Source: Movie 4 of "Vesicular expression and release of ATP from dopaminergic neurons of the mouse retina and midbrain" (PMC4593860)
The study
The authors ask which cells of the mouse retina and brain carry VNUT, a transporter that loads ATP into vesicles, and test whether and how such cells release ATP.

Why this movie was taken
It is one of a set comparing treatments on freshly dissociated retinal neurons from adult C57BL/6J mice. One VNUT-positive neuron is filmed live by confocal microscopy at 37°C. Red: VNUT antibody (Alexa 594), applied to unfixed cells. Green: quinacrine, a fluorescent marker of ATP-containing vesicles. The cell was pre-incubated with 400 µM cadmium, which blocks voltage-gated calcium channels; depolarising high-potassium saline (55 mM K+) is then added during filming, at 16 s according to the caption. The printed clock runs from 0 to about 55.7 s over 145 frames (roughly 0.39 s apart), whereas the caption gives a 44 s interval, so when the addition falls on the printed clock is unsure. Single panel; scale bar 7.5 µm.

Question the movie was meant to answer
What does the ATP-marker fluorescence near the cell membrane do when a neuron is given high potassium in the presence of cadmium?

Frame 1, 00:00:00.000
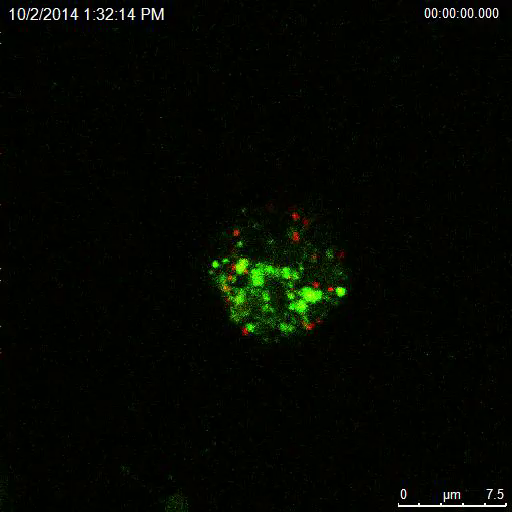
This is a single dissociated retinal neuron, rounded to about 9–10 µm across, at rest in cadmium before high potassium arrives. VNUT uses the membrane potential built by the vesicle's proton pump to load ATP, and quinacrine collects in such acidic, ATP-rich compartments. In other secretory cells, depolarisation opens voltage-gated calcium channels, calcium enters, and vesicles docked at the membrane fuse, losing their ATP and their quinacrine together. Here 55 mM potassium should still depolarise the cell, but cadmium should block calcium entry, so the test is whether stores near the membrane keep their quinacrine without that trigger.

At present the stores are loaded: quinacrine fills bright puncta through one side and the middle of the cell, with a few right at its edge, while the opposite side is dim and may hold the nucleus. The largest patches, over 1 µm, are probably vesicle clusters or lysosomes, which quinacrine also stains. VNUT antibody marks small spots, mostly toward the periphery, and only some overlap quinacrine. Because the cell was not fixed, the antibody probably reached mainly VNUT exposed at the surface or taken up by endocytosis, so quinacrine puncta without label need not lack VNUT. One frame cannot show whether any vesicle is releasing.

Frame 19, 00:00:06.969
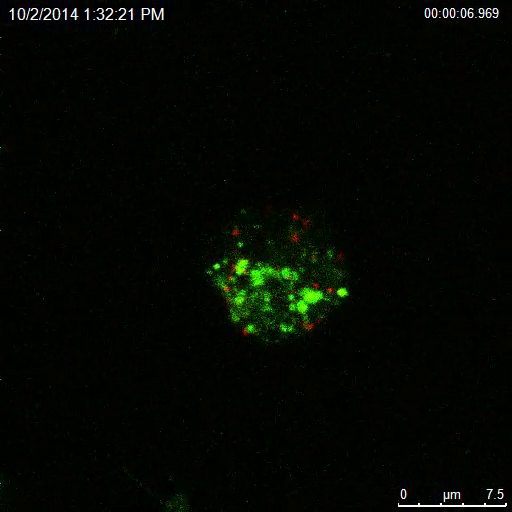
The neuron holds its stores at rest: over these 7 s, before the caption's addition time, the bright quinacrine puncta at its edge and the larger central clusters stay loaded and almost in place. No bright punctum at the membrane disappears abruptly, as one emptying by fusion might. Keeping quinacrine should mean that the proton pumps still hold these compartments acidic, so cadmium pretreatment has not visibly collapsed them. Their near-stillness suggests that most are tethered or crowded in the cytoplasm, though small movements would be missed.

One small punctum just inside the membrane fades gradually by about a third, while a faint neighbour at the edge keeps nearly all its brightness; a gradual fade like this fits slight movement through the focal plane better than release. VNUT label weakens by about a third across the cell while its spots keep their positions; bleaching of Alexa 594 is likelier than loss of the transporter. Quinacrine across the whole cell also dims by nearly a tenth. This slow fading is the baseline against which any later quinacrine loss must be judged.

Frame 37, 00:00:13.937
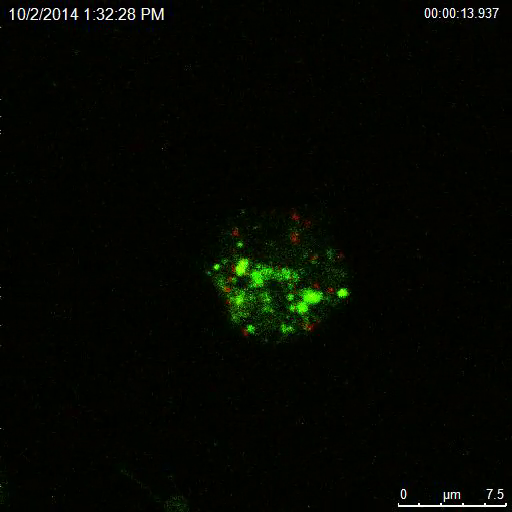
The neuron still holds its loaded stores. The quinacrine-filled punctum at its edge nearest the large cluster, the smaller one on the opposite edge and those along the base all remain bright and within a fraction of a micrometre of where they were. None empties abruptly. High potassium has probably not yet arrived: 16 s in the caption falls at 16 s on the printed clock, or near 20 s if the caption's 44 s is stretched to fit it. This is therefore about 14 s of resting behaviour in cadmium, with no sign of frequent spontaneous release from the bright membrane stores, although fusion of single small vesicles could go unseen.

A few small, weak quinacrine puncta inside the cell and at its dim edge blur or fade gradually, which slight drift in focus or bleaching explains as well as dye loss. VNUT antibody keeps dimming at fixed spots, supporting bleaching and suggesting that the labelled sites are not being rapidly redistributed.

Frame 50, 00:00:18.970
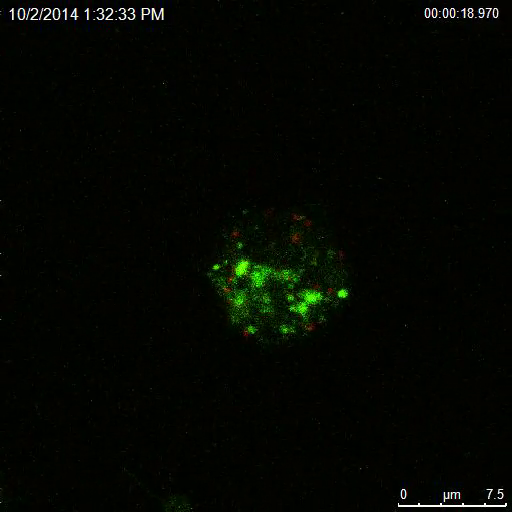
The neuron is probably depolarised during this interval and keeps its membrane-side stores. At about 16 s the cell wobbles by roughly 0.15 µm within a single scan and settles at once, the sharpest disturbance so far. It coincides with the caption's 16 s, so it probably marks high-potassium saline being added, although nothing in the movie reports the solution itself. That gives about 3 s of high potassium. No edge punctum empties in a step, which is what cadmium should produce: a depolarised membrane with too little calcium entering to trigger fusion.

Over the next 2 to 3 s, quinacrine weakens gradually by about 10 to 25% in the central band, the deeper clusters and the edge and base puncta alike. Stores in the cell interior cannot fuse directly with the plasma membrane, so this shared dip is likelier to be slight defocus after the disturbance than exocytosis, though brief partial loss is not yet excluded. One small quinacrine punctum becomes visible close to the dim-side edge, beside VNUT-labelled spots; it may be a vesicle shifted into the focal plane. VNUT antibody continues its slow dimming at fixed sites.

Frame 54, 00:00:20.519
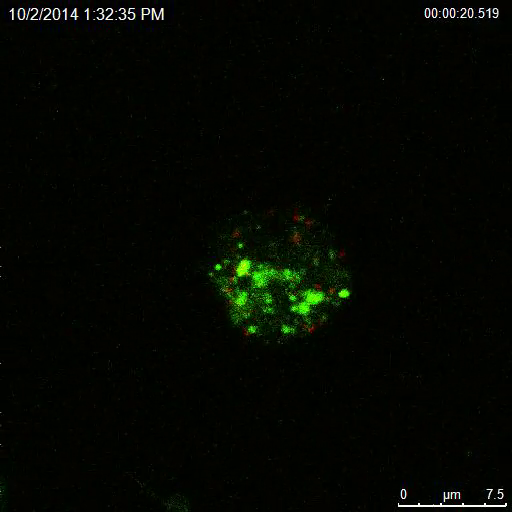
The neuron still holds its quinacrine-loaded stores at the membrane about 4 s after the disturbance that probably marks potassium arrival. The large punctum at the edge beside the big cluster, the small one on the opposite edge and the two along the base all brighten again by about 10 to 20%, and none empties. The continued loading fits cadmium stopping the calcium entry needed for fusion, although the movie shows neither the depolarisation nor calcium.

Quinacrine in the central band and deeper clusters recovers over the same 1.5 s. Vesicles are unlikely to reload together that fast, so the preceding shared dip was probably a brief change of focus, not release. The newly visible punctum at the dim-side edge also grows a little brighter. VNUT antibody keeps its pattern, and the cell shifts by only about 0.1 µm.

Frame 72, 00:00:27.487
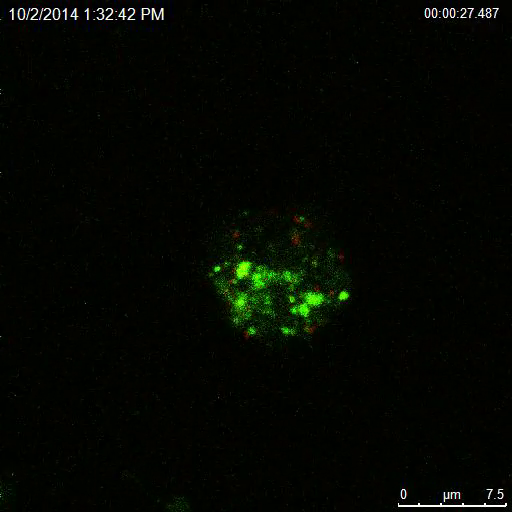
The neuron keeps its membrane-side stores loaded through what should now be sustained depolarisation, about 11 s after the probable addition. The large quinacrine punctum at the edge beside the big cluster stays bright throughout. The smaller one on the opposite edge and the two along the base also persist, only slightly weaker, and none empties in a step. Even the later estimate for the addition, near 20 s, would leave 7 s of high potassium, so the block is being tested either way. Retention fits cadmium keeping calcium entry too low to trigger fusion. It cannot by itself show that this cell would have released without cadmium, or that potassium reached it.

The small quinacrine punctum near the dim-side edge, beside VNUT-labelled spots, brightens steadily until about 27 s. It could be a vesicle moving into the focal plane near the membrane; a store about to release and one merely passing would look alike. Elsewhere quinacrine changes little, with gradual fading in some small central puncta, for which bleaching or slight focal drift is a sufficient explanation. VNUT antibody stays at the same sites but dims further, and the whole cell drifts only about 0.1 µm, with no obvious swelling.

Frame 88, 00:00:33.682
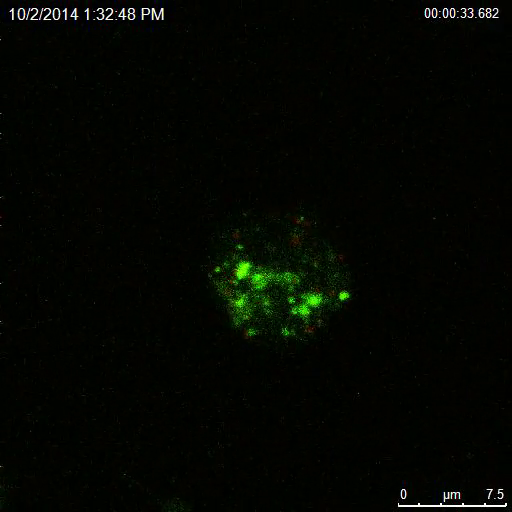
The neuron still keeps its membrane-side stores about 17 s after the probable addition of potassium, but nearly all its stores now dim. The large quinacrine punctum at the edge beside the big cluster stays compact and bright, so this store has neither fused fully nor lost its acidity. The base punctum beside a VNUT-labelled spot begins to fade first, at about 28 s, and has lost roughly 30%. The other base punctum and the small one on the opposite edge hold until about 31 s and then lose about a quarter. All decline over seconds and none vanishes.

Quinacrine also weakens in the deeper clusters and central band, where fusion with the plasma membrane cannot be the direct cause. Shared defocus or bleaching is therefore likelier than exocytosis, although slow partial release from the weaker edge puncta cannot be excluded. Calcium entry, if any gets past cadmium, has not triggered visible abrupt release. VNUT antibody fades further at unchanged sites.

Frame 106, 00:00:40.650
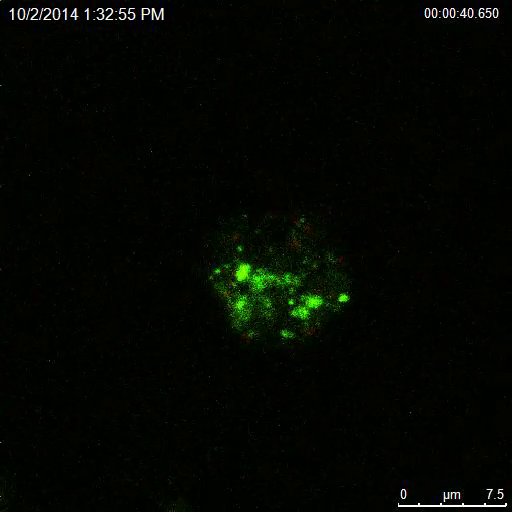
The neuron dims as a whole until about 36 to 37 s, its faintest point so far, and then brightens again, about 24 s after the probable addition of potassium. The quinacrine punctum at the edge beside the big cluster stays bright even at the trough. The small one on the opposite edge partly recovers, one of the two along the base returns almost fully, and the deeper clusters and central band recover with them. Vesicles that had fused would not refill together in about 4 s, so the shared dimming was probably defocus, neither bleaching nor release.

The other base punctum, next to a VNUT-labelled spot, is the exception. It goes on losing quinacrine to the trough and then stays faint while its neighbour regains its signal. It is the best candidate so far for dye loss at the membrane, perhaps slow or partial release through residual calcium. However, it has faded over several seconds with no visible puff, and a vesicle leaving the focal plane on its own would look the same.

One exceptional loss among several retained stores still fits cadmium preventing widespread calcium-triggered fusion. VNUT sites stay in place and faint.

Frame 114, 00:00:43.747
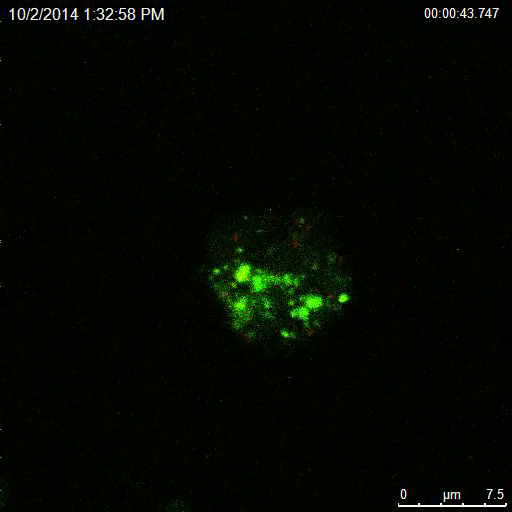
The neuron still holds its main stores at the membrane about 24 to 28 s after presumed potassium arrival, so the depolarisation, if it took place, has still not emptied them. The large quinacrine punctum at the edge beside the big cluster is essentially unchanged, the small one on the opposite edge persists, and the surviving base punctum tightens into a more compact spot. None is lost in a step.

The other base punctum, the earlier candidate for dye loss, stays as faint speckle. Its failure to recover while neighbouring stores sharpen makes a simple focus change across the whole cell a poorer explanation. Local movement of that vesicle out of the plane or slow release both remain possible.

One small punctum beside the paired clusters also dims, but it lies inside the cell outline, so its dimming more likely reflects vesicle movement through the focal plane than fusion at the visible edge. VNUT-labelled sites keep their positions, with no sign of redistribution.

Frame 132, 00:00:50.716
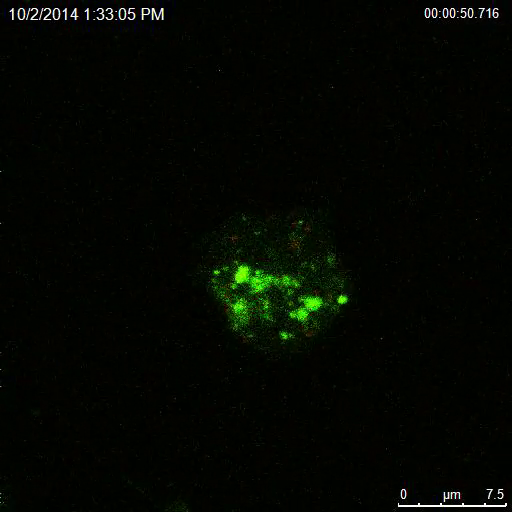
The neuron still retains its main membrane-side stores about 34 s after the probable addition of potassium. The large quinacrine punctum at the edge beside the big cluster stays bright, the small one on the opposite edge remains distinct, and the surviving base punctum changes little. No delayed wave of emptying follows, as might be expected if calcium were slowly building up past the cadmium block. The earlier candidate for dye loss at the base does not recover and weakens a little more, so release from that one store stays possible but unproven.

One small quinacrine punctum above the largest cluster, toward the dim region, fades over about 2 to 3 s, near 46 s, and does not return. The small punctum beside the paired clusters keeps fading too, while another, touching the largest cluster, grows brighter. The two that fade lie about 2 to 3 µm inside the visible edge, so vesicles moving in and out of the plane explain these opposite changes better than fusion at that edge. The central clusters brighten until about 49 s and then look slightly more diffuse, probably through a small focal change. Faint VNUT label stays at the same sites.

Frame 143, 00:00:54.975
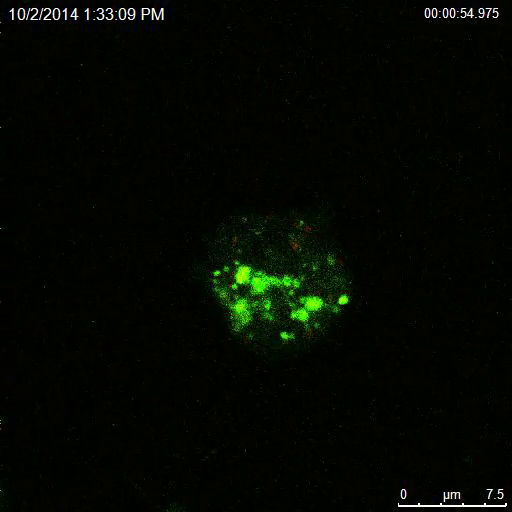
The neuron ends this stretch with its main membrane-side stores still loaded, about 35 to 39 s after presumed potassium arrival. The quinacrine punctum at the edge beside the big cluster stays compact and bright, the small one on the opposite edge remains distinct, and the surviving base punctum brightens slightly. None empties.

Quinacrine also sharpens in the central band, the paired clusters and several tiny puncta around the largest cluster, some barely resolved before. Stores at the membrane and deep inside recover together over a few seconds, so a return to focus is likelier than vesicles refilling or arriving. This supports reading the earlier shared dimming as mostly reversible defocus, with little lasting bleaching or release. The candidate store at the base still shows no clear recovery despite the sharper view, leaving slow release or local movement open.

VNUT-labelled sites are a little clearer in the same places. Overall, retention fits cadmium blocking calcium-triggered fusion, but needs the comparison without cadmium to prove it.

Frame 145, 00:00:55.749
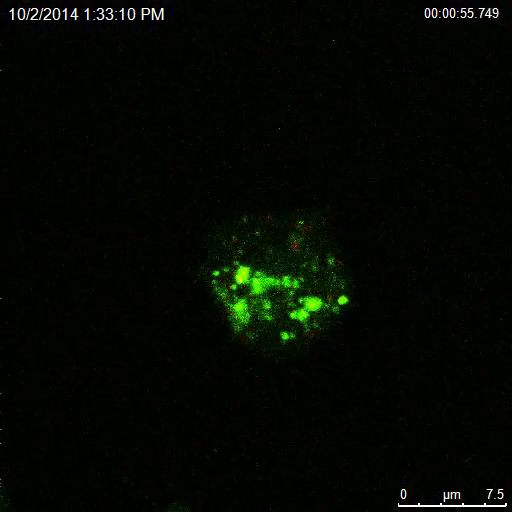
The neuron does not visibly change in this last 0.8 s and ends the movie with its main membrane-side stores still loaded, about 36 to 40 s after presumed potassium arrival. The quinacrine punctum at the edge beside the big cluster stays compact and bright, and the small one on the opposite edge and the surviving base punctum also persist. Slight dimming and sharpening of the deeper clusters is no more than frame-to-frame flicker, and VNUT sites stay put.

Retention this long means these compartments have kept both their acidity and their contents, as expected if cadmium keeps calcium entry below what fusion needs. The base punctum that faded between about 28 and 37 s is still only faint speckle, so slow release from that one store, or its movement out of the plane, remains open. Poor responsiveness of this cell, or stores that are lysosomes not poised to fuse, could also give retention. Only matched cells without cadmium can separate these explanations.

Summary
The proton pump of an ATP-storing vesicle powers VNUT (PMC12718155) and also lets the vesicle trap quinacrine, so the dye reports loaded, acidic stores. Depolarisation would normally open calcium channels and trigger fusion, and cadmium should block that step. This retinal neuron began with quinacrine in large internal clusters and several membrane-side puncta, and these stayed loaded through the baseline (0 to about 16 s). A brief wobble of about 0.15 µm at 15.9–16.3 s matches the caption's 16 s and probably marks the potassium addition; in both companion movies with potassium alone, a similar sudden disturbance falls within 2 s of the captioned time. No store emptied in a step. All stores dipped together by 19 s and recovered by 20.5 s, then dimmed more deeply from about 28 s to a trough near 37 s and recovered by 55 s, which favours reversible defocus over release and reloading. The large edge punctum beside the big cluster, the smaller one on the opposite edge and one base punctum persisted to 55.7 s. The other base punctum faded between about 28 and 37 s and did not recover. VNUT spots free of quinacrine faded to about a quarter at fixed sites, probably by bleaching, while the whole cell drifted about 0.6 µm.

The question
The membrane-side quinacrine was largely retained. The two opposite edge puncta and one base punctum remain at the end, and none empties abruptly. One base punctum is weaker by 33.68 s and only speckle at 43.75 and 55.75 s, so a single slow loss cannot be excluded. With potassium alone, in contrast, several small edge puncta in a companion movie lose more than half their signal within one 0.4 s frame, and in vehicle the total signal stays nearly steady. That contrast fits cadmium blocking calcium-triggered release. It is not clean, however: in both potassium-alone movies a neighbouring stained body brightens by about 30 to 50% in the same second, and some puncta in one cell brighten while others vanish, so a focal jump contributes to those losses. The movie therefore answers the descriptive question fairly well but does not show why. An unresponsive cell, lysosomal stores (quinacrine marks mainly lysosomes in cochlear marginal cells, PMC4750035) or potassium not reaching the cell also fit.

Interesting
First, one base punctum beside a VNUT-labelled spot loses quinacrine over about 10 s and stays dark when its neighbour recovers. Two small puncta well inside the cell also fade, at about 42–51 s, while another grows brighter, so vesicles moving through the plane are a likely cause for all of them; calcium-channel-independent release at the base is possible (low confidence). Fast z-stacks or TIRF with an extracellular ATP sensor, with and without calcium chelation, would separate these.

Second, diffuse quinacrine on the dim side dips with everything else near 37 s but ends about 30% above its starting level, while the bright stores end no brighter than they began. Dye may leak from acidic stores into the cytoplasm, or into the nucleus, where quinacrine could bind DNA. Defocus is also possible (low to moderate confidence). A nuclear dye and bafilomycin, which stops proton pumping, would test leakage.

Third, a small quinacrine punctum appears beside VNUT spots near the dim-side edge at about 17 s, just after the wobble, brightens until about 27 s and is still there at the end. It may be a vesicle approaching the membrane or one tipped into focus. Many quinacrine stores lack clear VNUT label, and the apparent VNUT signal in the brightest ones does not fade with the other spots, so part of that overlap is probably quinacrine bleed-through. Tagged VNUT with LAMP1 labelling, filmed in 3D, would separate vesicles from lysosomes and arrival from defocus.

